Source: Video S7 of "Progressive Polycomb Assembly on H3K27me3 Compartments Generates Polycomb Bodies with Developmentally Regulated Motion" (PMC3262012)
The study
The authors image Polycomb group proteins, which keep developmental genes silent, in Drosophila embryos. These proteins concentrate in nuclear foci called Polycomb (PC) bodies. The authors study how these foci form and behave during embryogenesis.

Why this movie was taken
It follows PC bodies over longer times than the study's 15 s and 3 min recordings. Living transgenic embryos express Polyhomeotic fused to GFP (PH-GFP), shown in grey; bright spots in nuclei are PC bodies. PH-GFP gives only weak signal in the rest of the nucleus. The methods place imaging in epidermal cells of the anterior embryo. Title cards introduce the film ("Motion of Ph bodies (4D)"); embryos at stages 5 (blastoderm cellularization), 11 (germ band elongation) and 15 are included, with a stage label in the frame. Confocal volumes: 12 sections 0.5 µm apart, one volume every 10 s according to the text; the clips are 30 or 10 min long. A clock is printed at lower left. Scale bar 3 µm in the last frame.

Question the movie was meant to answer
How do PC bodies behave within nuclei over many minutes, and how does this compare between the embryonic stages?

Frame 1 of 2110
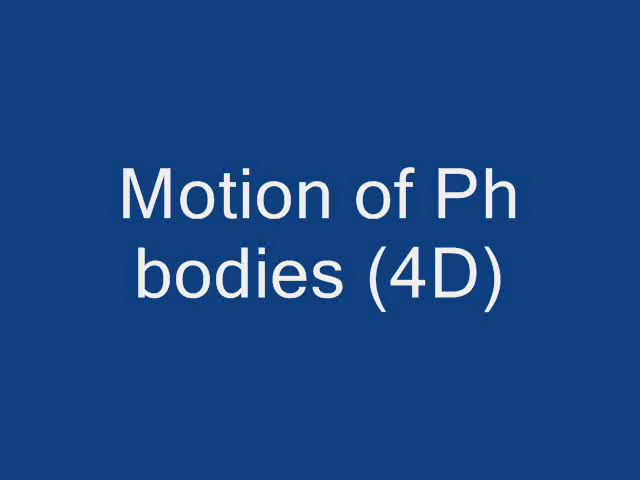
Polycomb proteins keep developmental genes, such as the Hox genes, switched off in Drosophila cells where they should stay silent. Polyhomeotic (PH), the protein tagged here with GFP, is a core subunit of the PRC1 complex. From other work, PRC1 is recruited to Polycomb response elements and to chromatin that PRC2 has marked with H3K27me3, and PH can self-associate through its SAM domain, which helps to cluster and compact the bound chromatin. Where enough PH gathers on target genes, the nucleus shows a PC body. Because a body is built on chromatin, its movement should largely report how the underlying locus moves: jiggling within a limited volume, tethered by the chromosome fibre, and sometimes carried along by the whole nucleus. Bodies that meet could bring distant silenced genes together.

The experiment asks how far bodies wander, and whether they persist or meet, over 10 to 30 minutes, and whether this changes from the newly cellularizing blastoderm (stage 5) through germ band elongation (stage 11) to differentiating epidermis (stage 15). Chromatin probably becomes more constrained as cells differentiate, but that remains to be tested.

No nucleus is in view yet: this frame is only the title, "Motion of Ph bodies (4D)", so the state of the bodies is still unknown.

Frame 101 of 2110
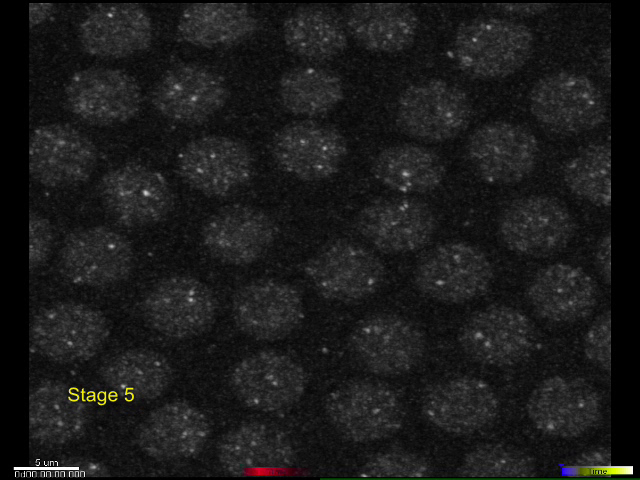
In the stage 5 blastoderm, nuclei have already gathered some PH into PC bodies, while much of it is still spread through the nucleoplasm. Each evenly spaced nucleus, about 5 µm across, shows a grainy PH-GFP haze with usually a few small bright foci. The cytoplasm between nuclei is nearly dark, so most PH is nuclear.

From other work, this is the long interphase of cycle 14, when broad zygotic transcription starts and H3K27me3 domains are building up. Small foci over a strong haze would fit target genes that are still loading PRC1, though the finest grains may be noise. Neighbouring nuclei differ in the number and brightness of their foci, perhaps because loading varies or because bodies lie at different depths. Some nuclei hold two close foci, which could be different target loci or homologues not yet paired.

The clock is at its start, so this is the baseline and nothing can be said yet about motion.

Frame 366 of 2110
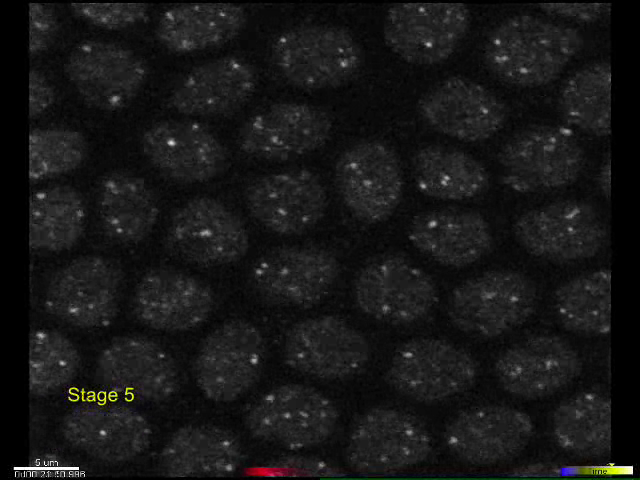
Over about 21 minutes, stage 5 nuclei keep PH concentrated in PC bodies, and the bodies stand out more clearly from the nucleoplasm. Much of that gain comes within the first five minutes, as the image becomes less grainy, so it may partly be imaging; continued PRC1 loading onto target chromatin is possible but unproven.

The bodies change their spacing inside nuclei without dissolving wholesale. One nucleus shows a bright body early, loses it from view for only about a minute after 7 minutes, and has a bright, often compound focus in the same part of the nucleus from about 8 minutes onward. So brief a gap fits vertical movement or a loosening of neighbouring loci better than disassembly; fusion is not established.

The nuclei also drift together by about 5 µm, enlarge slightly and become more oval and less evenly arranged. One shrinks and disappears, most likely by leaving the imaged depth. Late cellularization or early tissue movements probably drive this, so body motion must be measured relative to each nucleus.

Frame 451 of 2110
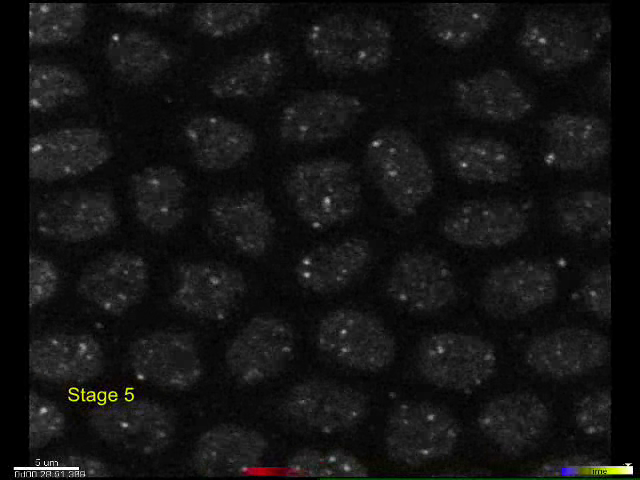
Over these seven minutes or so of the stage 5 clip, nuclei keep their PC bodies while individual bodies repeatedly change in visibility and spacing. One nucleus's bright compound focus breaks into a diffuse cluster, returns as a compact spot, then is faint at the end. Another keeps two foci close to one edge nearly throughout, at times so near each other that they look like a single elongated spot before parting again. Such reversals fit chromatin shifting within the nucleus, or nuclei rotating bodies through the imaged depth, better than stable fusion or one-way disassembly.

The epithelium carries its nuclei about 2–3 µm in a shared direction, while some elongate, tilt or show smaller cross-sections and the gaps between them widen. Early morphogenetic movement probably deforms or displaces the nuclei, though a change of optical plane would also shrink them. The earlier slight enlargement was therefore not a lasting trend.

A few bright puncta lie between nuclei, so not every bright spot is a PC body; their identity is unknown.

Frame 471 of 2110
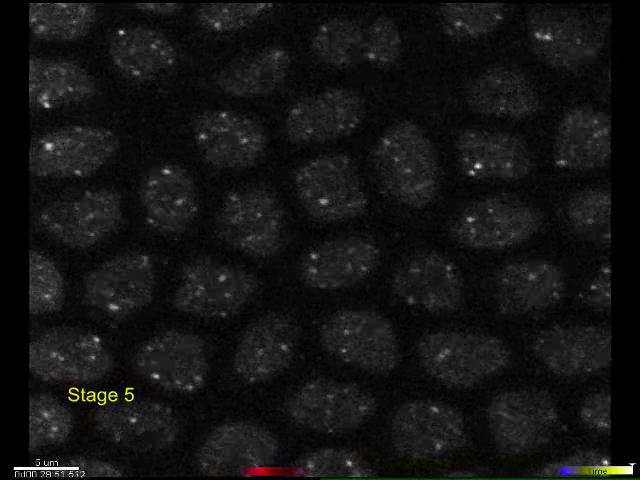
In this last minute and a half of the stage 5 clip, nuclei keep their PC bodies, but the bodies rearrange within tens of seconds. In one nucleus, three foci lie roughly in a line, bunch into a triangle, then end as a tight pair near the nuclear edge. A nearby elongated nucleus loses its bright end focus from view within about 40 s, then shows a line of weaker foci about 20 s later, while another keeps two edge foci throughout. Changes this quick and this reversible fit chromatin jiggling or nuclei turning foci through depth better than bodies being built or dismantled, though PH exchange could alter brightness.

The tissue carries its nuclei about another 0.5 µm in the shared direction, so only movement relative to each nucleus counts as body motion.

One large nuclear profile becomes notched and then looks like two unequal profiles. PH stays nuclear, with no visible chromosome condensation or separation, so a lobed nucleus or two overlapping nuclei moving apart is more likely than mitosis.

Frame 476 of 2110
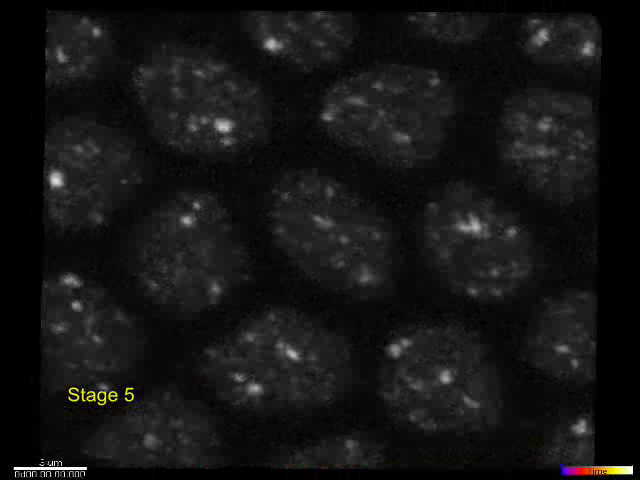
The movie has cut to a second stage 5 recording, with the clock back at zero, so the differences from the last frame are not changes in the same nuclei. The nuclei look larger only because of higher magnification: by the scale bar, which seems to read 3 µm, they are still about 5 µm across.

PH is again organised in the same way, nuclear, with a faint nucleoplasmic pool and several bodies of unequal brightness per nucleus. Finding this in a second field suggests the pattern is typical of the stage. The finer view shows that some bodies are compound: one nucleus has a bright body with smaller foci beside it, and others have close pairs or irregular, elongated clusters. These probably represent several PRC1-bound loci, or incompletely paired homologues, lying close together, though overlap in depth or movement during scanning could also produce them.

This is a new baseline; whether the clustered foci separate or merge cannot be judged yet.

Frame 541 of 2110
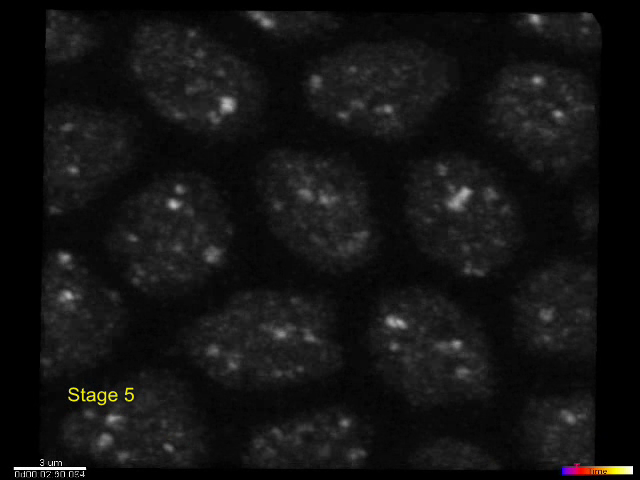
Over about two minutes, stage 5 nuclei keep their larger PC bodies in roughly the same territories, while closely clustered bodies tighten and loosen. The nucleus with the irregular bright cluster shows it condensing to one compact spot by about 80–100 s, then opening into a short rod of adjoining foci. In the nucleus below it, a close pair at the edge becomes a single spot and then a pair again. These reversals fit neighbouring PRC1-bound loci that approach and part on tethered chromatin better than permanent fusion, although rotation of a pair in depth could look the same.

Other bodies are steadier: one nucleus holds foci toward two sides throughout, with shifts of mostly under 1 µm relative to the nucleus. The central nucleus's edge body ends diffuse, through loosening or a change of depth.

The tissue carries all the nuclei together by about 1 µm, so the bright body lost from a nucleus at the field edge probably left view rather than dissolved.

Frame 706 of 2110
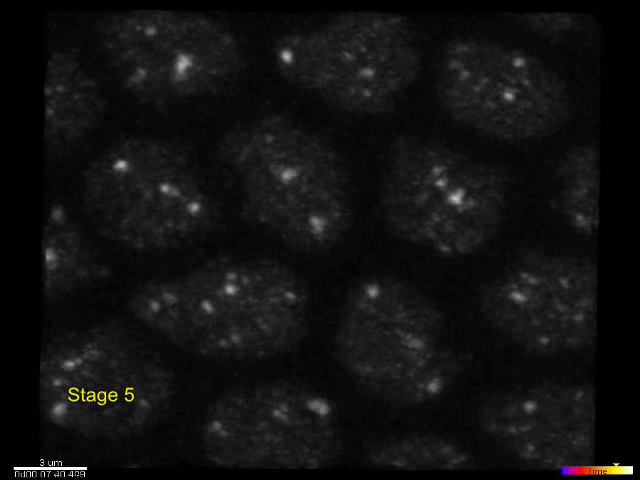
Over about the next five and a half minutes, the stage 5 nuclei rearrange neighbouring PC bodies over roughly a micrometre, while the larger bodies mostly stay in the same territories. In the nucleus with the bright rod, the cluster opens into two foci about 1.4 µm apart midway. They then draw closer, ending as a bright body with smaller foci alongside.

The central nucleus shows a loose inner cluster that spreads and re-forms as one compact body. Its edge body, diffuse earlier, keeps its place and sharpens again, so that fading was not lasting disassembly. The nucleus below and to its side likewise keeps a body at one end, alternating between a single spot and a close pair. This favours chromatin tethered within a limited volume, with some flexibility between linked or nearby loci; changes in depth still contribute, and no lasting fusion is shown.

The tissue carries the nuclei together another 1.4 µm or so, more than most body movements within them. The nucleoplasmic PH pool dims by roughly a tenth while the brightest bodies hold their brightness. Slow bleaching probably explains most of the dimming, and nothing shows PH leaving the bodies.

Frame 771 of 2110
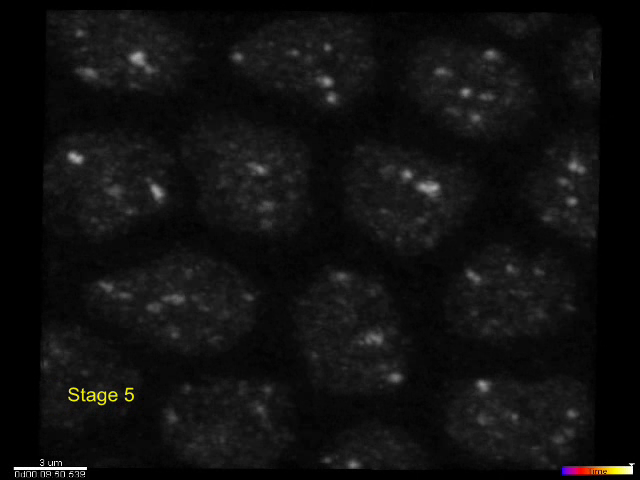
In the last two minutes or so of this stage 5 clip, PC bodies keep rearranging locally while most stay within their nuclear territories. In the nucleus with the bright cluster, the foci spread into a bent chain, pack into a rod, then regroup as an elongated body with one smaller focus beside it. They reshape without scattering, as expected if linked or neighbouring PRC1-bound loci sit on flexible chromatin. In another nucleus, three prominent bodies become two as the middle one fades and the inner-edge one brightens and elongates. Merging is possible, but so is a change of depth. The central nucleus's edge body splits into a pair, then both its bodies dim, so apparent brightness is not a reliable measure of PH loading.

The nuclei move together by about 1.7 µm, at a fairly even 0.8 µm per minute, roughly three times the pace of the preceding minutes. Sustained acceleration of this kind fits tissue movement, perhaps early gastrulation, though embryo drift is possible. Over the ten-minute clip, bodies persist as a population but no stable fusion is proven.

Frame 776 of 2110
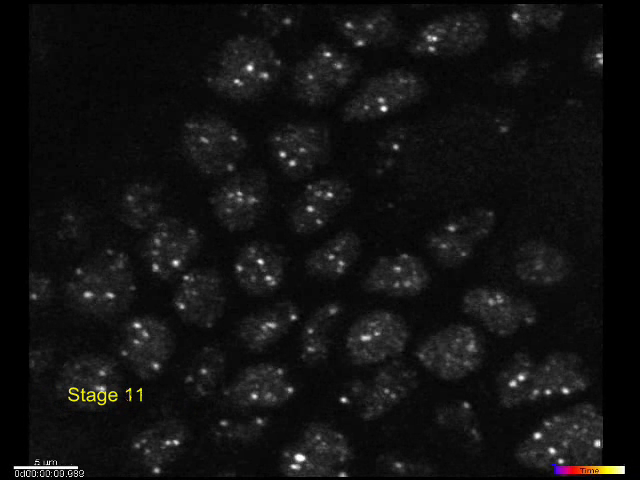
By stage 11, in a different embryo, nuclei carry PH in sharper, more compact PC bodies than at stage 5. Many show two to six discrete foci, about half a micrometre wide, standing out clearly from a weaker nucleoplasmic pool. This fits more PRC1 settling on target chromatin as silencing matures; in other work, homologue pairing also increases through embryogenesis, which could merge signals into fewer, brighter spots. Lower magnification and display settings may exaggerate the contrast.

The blastoderm's regular array has given way to nuclei of varied size, shape and spacing, mostly about 4–5 µm across, as expected after gastrulation and asynchronous divisions. Small, faint profiles are probably nuclei only grazed by the imaged volume. One broad gap holds a very faint haze without a nucleus, possibly a mitotic cell that has released PH, or out-of-focus tissue.

The clock has restarted, so this is the baseline; whether these bodies move less than at stage 5 is still open.

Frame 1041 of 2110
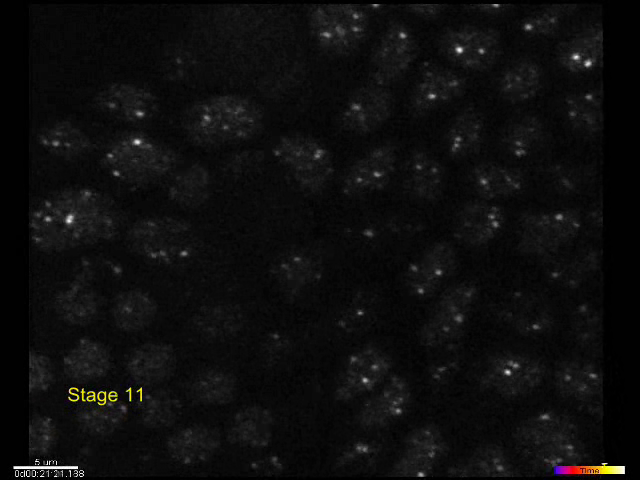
A group of stage 11 cells enters mitosis, and each dismantles its PC bodies and rebuilds its nuclei. From about 6–7.5 minutes, nuclei on one side of the field become rounder, larger and smoother, with PH spread through them and foci faint or lost. By 11 minutes these have vanished into a diffuse haze; nuclei further in follow by 14–18 minutes, and two overlapping nuclei near the tissue margin by about 21. Probably PRC1 leaves condensing chromosomes, then disperses through the cell at nuclear envelope breakdown; in other Drosophila cells only 0.4–2% of PC or PH stays bound in metaphase (PMC3527277). From about 17.5 minutes small, dim, smooth nuclei appear in the first group's place, roughly seven minutes after its haze formed, likely daughters importing PH before rebuilding bodies.

The broad gap noted earlier was probably a cell in this state: two smooth nuclei emerge there from about 2.5 minutes, and the one I can follow gathers its first bright inner focus only by about 12 minutes and several by 15–18.

Non-dividing neighbours keep several bodies throughout, so dissolution is tied to the cell cycle. Their general dimming is probably bleaching. The tissue carries nuclei roughly 8–9 µm, mostly in the first half, and some foci-bearing nuclei enter view.

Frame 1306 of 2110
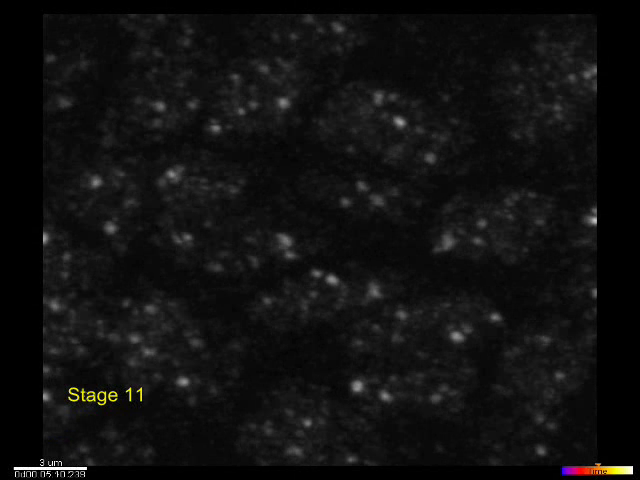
In the last minutes of the first stage 11 clip, probable daughter nuclei reload PH only slowly and unevenly. They stay small, about 3 µm across. One gathers a single bright focus that comes and goes from about 21 minutes and is still there near the end, while others, including a faint adjacent pair, remain nearly smooth next to non-dividing neighbours with strong bodies. Tissue movement makes some identities uncertain, but the order fits PH import first, followed by gradual reloading onto target chromatin.

A second stage 11 recording then begins, closer up. Over its first five minutes, non-dividing nuclei keep several bodies, about half a micrometre wide, and rearrange them within the nucleus. In the central nucleus, a compact cluster opens into a row of foci by about 2.7 minutes, packs into one body by about 4.5, and ends as a close pair. In the nucleus beside it, one compact bright body gives way to a pair roughly 0.6 µm apart by 3.7 minutes. As at stage 5, loosely linked loci or rotation in depth could explain this; whether the bodies move less than at stage 5 needs measurement. The later overall dimming is probably bleaching.

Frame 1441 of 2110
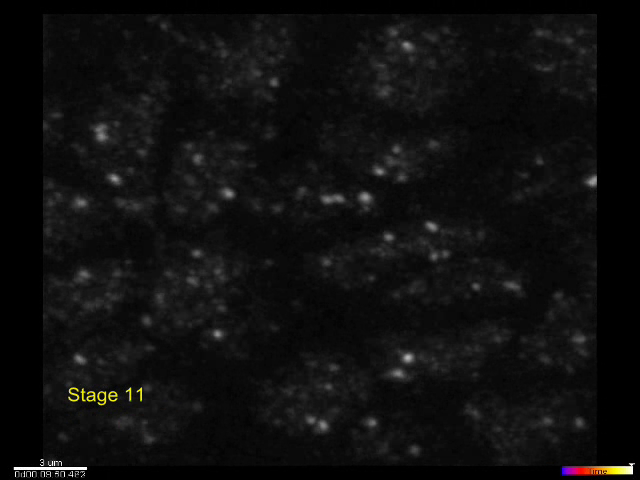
Over the rest of this close-up clip (about 5 to 10 minutes), stage 11 nuclei keep their PC bodies while nearby bodies cluster and separate within seconds to minutes. In the central nucleus, a loose cluster becomes compact by about 7 minutes, dims, then opens into a rod of two foci with a bright body about 1.3 µm away. In its neighbour, three foci blur, tighten, line up as a short rod and spread again. PRC1-bound loci moving on flexible, tethered chromatin would do this, although rotation in depth could mimic it.

One nucleus holds two prominent bodies for most of the time, their spacing varying between roughly 1.1 and 2.6 µm and both fading for a while around 8–9 minutes, so territories persist without locking loci together. Bodies are nevertheless less mobile than at stage 5: in the close-up clips, neighbouring bodies shift relative to each other by a median of about 0.3 µm in 10 s, against about 0.4 µm in the blastoderm. Tighter chromatin tethering is a likely reason, though each stage is one embryo here. No lasting fusion is evident.

The tissue carries nuclei about 2–3 µm. Some profiles narrow and one fades, probably through deformation or loss from the imaged depth. None of the followed nuclei disperses its bodies as the mitotic group did, consistent with continued interphase.

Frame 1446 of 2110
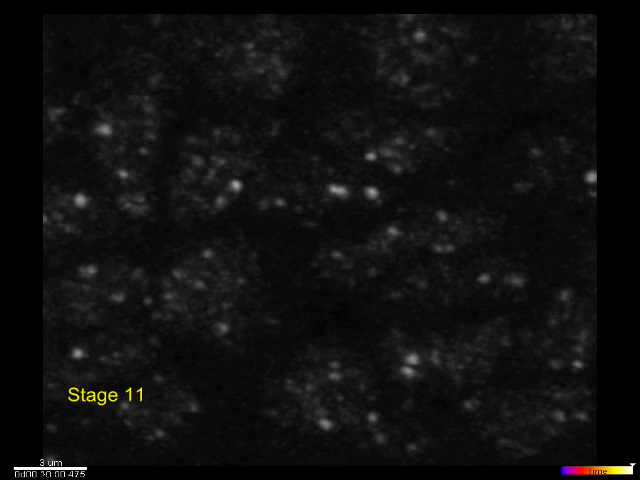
In the last 10 s of this close-up, stage 11 nuclei keep their PC bodies while closely spaced bodies shift by a few tenths of a micrometre. In the central nucleus, the rod of two foci tightens slightly but stays about 1.3 µm from its bright companion. Lower in the tissue, a close pair draws from roughly 0.8 to 0.5 µm apart and turns, and another pair now looks like one spot. In the cluster next to the central nucleus, one focus moves about half a micrometre or more relative to its surroundings, if it is the same body.

So local approach can happen within one 10 s volume interval, as expected for PRC1-bound loci jiggling on tethered chromatin, although turning in depth could shorten the apparent spacing. A bright focus at the edge of another nucleus is lost from view, too abruptly to show disassembly.

The tissue carries most nuclei about 0.3 µm together, so shared displacement still accounts for much of the apparent body motion.

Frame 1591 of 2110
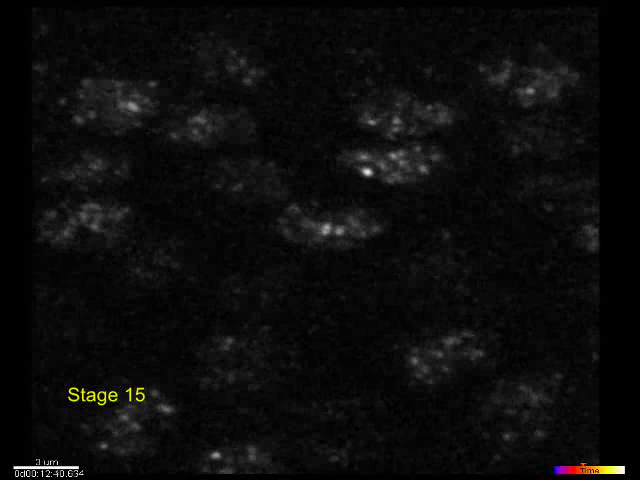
By stage 15, in another embryo, epidermal nuclei hold PH in one or a few prominent PC bodies among many fine foci. Most nuclei are flattened, roughly 4–5 µm by 2–2.5 µm, with their long axes largely aligned, probably reflecting cell shape in the maturing epidermis. The bodies do not stand out more clearly than at stage 11, though display settings may contribute.

Over about 12 minutes, one nucleus keeps its brightest body near the same end, dimming and brightening but never changing territory. This suggests a constrained locus. In the nucleus beside it, an edge body gives way to central foci, then a separated pair and finally a close pair, while the nucleus itself broadens and then narrows. The broadening comes as the embryo drifts by about 1.7 µm between roughly 3 and 6 minutes, and the narrowing follows its abrupt return, so a passing change of depth probably accounts for much of the shape change and some of the rearrangement.

No nucleus followed shows mitotic loss of bodies, fitting the post-mitotic state known for most stage 15 epidermis. Neighbours largely keep their arrangement because realignment hides the drift. Mobility looks lower in one nucleus, but not in all.

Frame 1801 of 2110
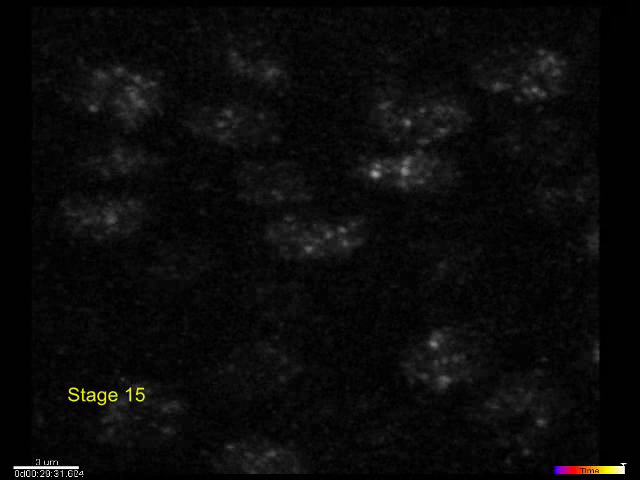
Over the last 17 minutes of this stage 15 clip, one epidermal nucleus holds its dominant PC body in a restricted territory while smaller foci regroup around it. The body stays near the same end throughout, shifting only a few tenths of a micrometre relative to the nucleus. It looks double more than once, at about 20 minutes and repeatedly between about 24 and 27, and is compact in between and at the end, when a second focus lies about 1.4 µm away. Keeping its place for nearly half an hour strengthens the case for a constrained locus, while the recurrent doubling suggests local flexibility in linked loci or homologues.

The nucleus beside it loses its close central pair within about three minutes and then shows changing scattered foci, so the pair was no lasting fusion. A third nucleus rounds up from an oblique oval and ends with two bright foci about 1.7 µm apart. Rotation or deformation probably brought these into view.

No followed nucleus shows mitotic dispersal. The slow general dimming is probably bleaching, and the faintest nuclei may also have shifted in depth.

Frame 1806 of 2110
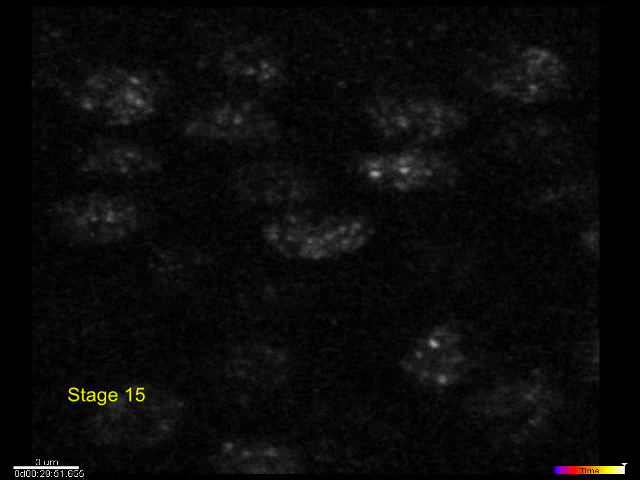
In these last 20 s of the stage 15 clip, the epidermal nuclei keep their main PC bodies almost in place while smaller foci flicker. The nucleus with the dominant body holds it at the same end, still about 1.4 µm from its second focus, and the two shift by no more than about 0.1 µm. The rounded nucleus also keeps its two bright foci, with their spacing unchanged at about 1.7 µm. Such stillness over one or two volumes is what tightly tethered PRC1-bound chromatin would show.

The foci in the neighbouring nuclei are less steady. In one, the single prominent focus weakens; in the elongated nucleus below, a few distinct foci give way to many fine grains. Over so short a time, small depth shifts or noise in a dim, probably bleached signal explain this better than disassembly.

At stage 11, nearby bodies changed spacing by a few tenths of a micrometre within one 10 s interval, so the brightest bodies here look calmer, but two nuclei are too few to establish a stage difference.

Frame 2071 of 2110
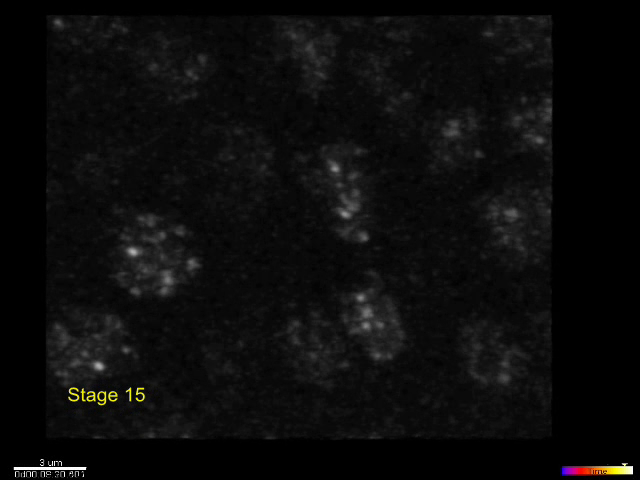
In a second stage 15 recording, epidermal nuclei again hold PH in one or a few brighter PC bodies among many fine foci, and some bodies keep their territory from about 1.5 to 9.3 minutes. The elongated central nucleus keeps a focus near the same end while it narrows and a chain of foci becomes clearer in its other half. The nucleus below keeps a central cluster that loosens into a short row.

Not every body stays put. In the roundest nucleus, the brightest focus travels steadily about a quarter turn around the nucleus, mostly between about 3 and 6 minutes, staying roughly 0.8 µm from the nuclear centre, and then stops. It can be followed from volume to volume, so it is probably one body. Turning of the whole nucleus could carry it round without its crossing the interior, though the smaller foci cannot be followed well enough to show that they turn with it. Another nucleus's central body brightens around 3 minutes and then fluctuates, bright again by about 8, as depth changes, loosening or PH exchange would produce.

Constraint therefore looks real for some loci but not uniform. No followed nucleus disperses its bodies as in mitosis. Nuclei here are rounder and less aligned, so the earlier flattening is not general at this stage. Realignment hides a tissue drift of nearly 2 µm that begins after about 5 minutes.

